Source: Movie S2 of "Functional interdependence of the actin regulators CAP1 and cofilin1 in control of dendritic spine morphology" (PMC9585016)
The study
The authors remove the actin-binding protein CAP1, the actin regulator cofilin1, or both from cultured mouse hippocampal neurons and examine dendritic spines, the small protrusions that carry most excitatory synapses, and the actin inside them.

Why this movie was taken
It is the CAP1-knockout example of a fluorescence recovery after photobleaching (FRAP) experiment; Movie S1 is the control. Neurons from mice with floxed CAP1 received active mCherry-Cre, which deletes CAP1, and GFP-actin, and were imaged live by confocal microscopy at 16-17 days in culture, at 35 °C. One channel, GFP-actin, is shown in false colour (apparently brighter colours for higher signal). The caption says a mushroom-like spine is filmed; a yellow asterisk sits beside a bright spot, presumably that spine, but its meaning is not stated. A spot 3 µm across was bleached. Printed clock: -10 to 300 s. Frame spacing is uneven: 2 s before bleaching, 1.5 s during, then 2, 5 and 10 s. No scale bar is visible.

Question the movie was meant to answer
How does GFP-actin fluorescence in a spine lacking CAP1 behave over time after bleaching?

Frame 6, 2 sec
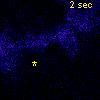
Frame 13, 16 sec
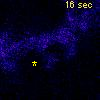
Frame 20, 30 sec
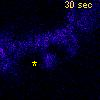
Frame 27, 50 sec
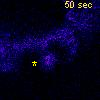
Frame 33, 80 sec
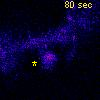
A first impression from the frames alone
Slow, nearly complete single-phase actin recovery in the CAP1-lacking spine. The frames show the head almost dark at 2 s, faint at 16 s, near shaft brightness around 30-36 s, clearly above the shaft by 60-65 s, and still gaining past two minutes. Earlier readings in the notes give about 70-73% of prebleach at the end, with the shaft about a fifth dimmer. Published spine recoveries cited in the notes are mostly over within a minute, and the earlier summary put the control movie two to three times faster with a similar final level. Inference: loss of CAP1 may slow the exchange of most filaments without greatly enlarging the stable pool. Slowed pointed-end disassembly and slowed monomer recharging would look the same here. This is one spine.

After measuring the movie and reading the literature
Slower actin renewal in a CAP1-lacking spine
In the one spine filmed without the protein CAP1, bleached actin signal came back more slowly than in the one control spine filmed, a slowing the paper already reports from 33 knockout and 32 control spines; whether the recovery is nearly complete cannot be settled from this movie.

What cannot be settled comes first. There is one knockout spine and one control spine, so these movies cannot show that CAP1 loss causes anything, nor which activity of CAP1 matters. 'Nearly complete' is not established either. Raw fluorescence returns to 71% of its starting level. Correcting by the average of four shaft patches suggests 0.93-0.97, but single patches give 0.81 to 1.50 in the knockout and 0.69 to 1.09 in the control. 'Single-phase' is the simplest adequate description, with reservations: after 200 s the head brightens twice as fast as the fit predicts, there is a hump near 125-165 s, and the half-time varies from 49 to 98 s with the fitted window.

What is seen is slow recovery in 1 of 1 knockout spine. The head falls to 2% at 2 s, then reaches 23% at 30-36 s, 37% at about a minute and 54% at two minutes. The full fit gives a half-time of 66 s against 24 s in the control, with similar raw plateaus, 0.75 and 0.74. Initial slopes, which need no plateau, differ 2.6-fold. Mask, tracking, simulated display gamma and clipping leave at least a 2.4-fold gap; the least favourable choice of shaft patches leaves 1.6-fold. The knockout head is the smaller here, so size does not explain it.

The first reader's interpretation is partly supported. Slower exchange is what the authors conclude from 33 knockout and 32 control spines: 47.75 against 31.60 s, P < 0.05. That is a 51% difference with overlapping ranges, so the filmed pair exaggerates it. The claim about the stable pool is not supported: the group fraction is 0.34 against 0.22, P = 0.087, which neither shows nor excludes enlargement.

Mechanism is inference. In vitro, CAP speeds pointed-end disassembly with cofilin and recharges monomers; the paper discusses both. FRAP of one spine cannot separate them. Published spines without CAP1 manipulation vary many-fold, so chance variation stays the main rival for this pair.

The nearest known work is the source paper itself. Fig. 3B pictures this spine and Fig. 3C-E plot the result; Fig. S4 shows CAP1 loss in a Cre-positive neuron, not the filmed one, and Fig. 8 is a scheme. One-phase recovery was the authors' chosen fit. Nothing biological remains as new.

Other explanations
1. Spine-to-spine variation alone (about 25% for this pair). For: one spine each; overlapping group ranges; time constants in unmanipulated spines 17 ± 10 s and 1.1-46.8 s. Against: significant group difference in the paper.
2. Larger head recovers more slowly (about 5%). For: KO mushroom heads are 22% wider on average, larger spines recover more slowly. Against: in this pair the KO head is the smaller, 9.1 vs 10.7 px.
3. Depleted supply of fluorescent actin (about 5% for the rate gap; likely for lowering the raw plateau). For: shaft patches lose light at the pulse. Against: four-patch means are equal, 0.78 in both movies. Limit: single patches range 0.65-1.02 in the control.
4. Display scaling, clipping, drift or focus (under 5%). Against: ratio stays 2.4 or more under simulated scaling and clipping, masks agree. Limit: true display settings unknown.
5. Narrow neck (about 5%). For: neck hard to see early. Against: neck patch at 0.19 while the head is at 0.04 at 2-8 s; monomer exchange normally under 1 s. Limit: the patch lies beside the shaft, so blur may contribute; neck width not measured.
6. Slower disassembly versus slower nucleotide exchange: not separable; no odds given.

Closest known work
Nearest: PMC9585016, the source (passages and figures opened): same experiment, same slower-recovery conclusion, same spine pictured. Nothing biological is left as new; only the remark that the example pair exaggerates the mean.
PMC4122166 (passages opened): spine FRAP methods, variable single-spine time constants, FRAP weak for the stable pool; no CAP1 result in the passages read.
PMC4736993 (passages opened): GFP-actin time constants 1.1-46.8 s, slower in larger spines; no CAP1 result in the passages read.
PMC6876575 (passages opened): CAP with cofilin speeds pointed-end disassembly in vitro, cites slower turnover after CAP depletion elsewhere; not spines.
PMC4960234 (opened by search words; no spine FRAP found): CAP2 mutant neurons accumulate F-actin.
PMC11335277 (opened by search words; no FRAP match): CAP and INF2 in spine maturation.
PMC6876572 (not opened, search abstract only): the same CAP-cofilin synergy in vitro.

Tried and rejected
Tests against the reading: patch-by-patch shaft correction (plateau 0.81-1.50 KO, 0.69-1.09 control, so my earlier 'almost complete once corrected' is withdrawn); late slope (twice the fit); fit-window test (half-time 49-98 s). Tests that did not change the rate result: mask size, tracking, gamma, clipping, initial slope. Rejected: two-phase and stretched fits (no gain), head size (KO smaller here), repeated frames (none). The 125-165 s hump occurs once; the sharpness index stayed at about 0.14 but is only weakly sensitive, so focus is not excluded.

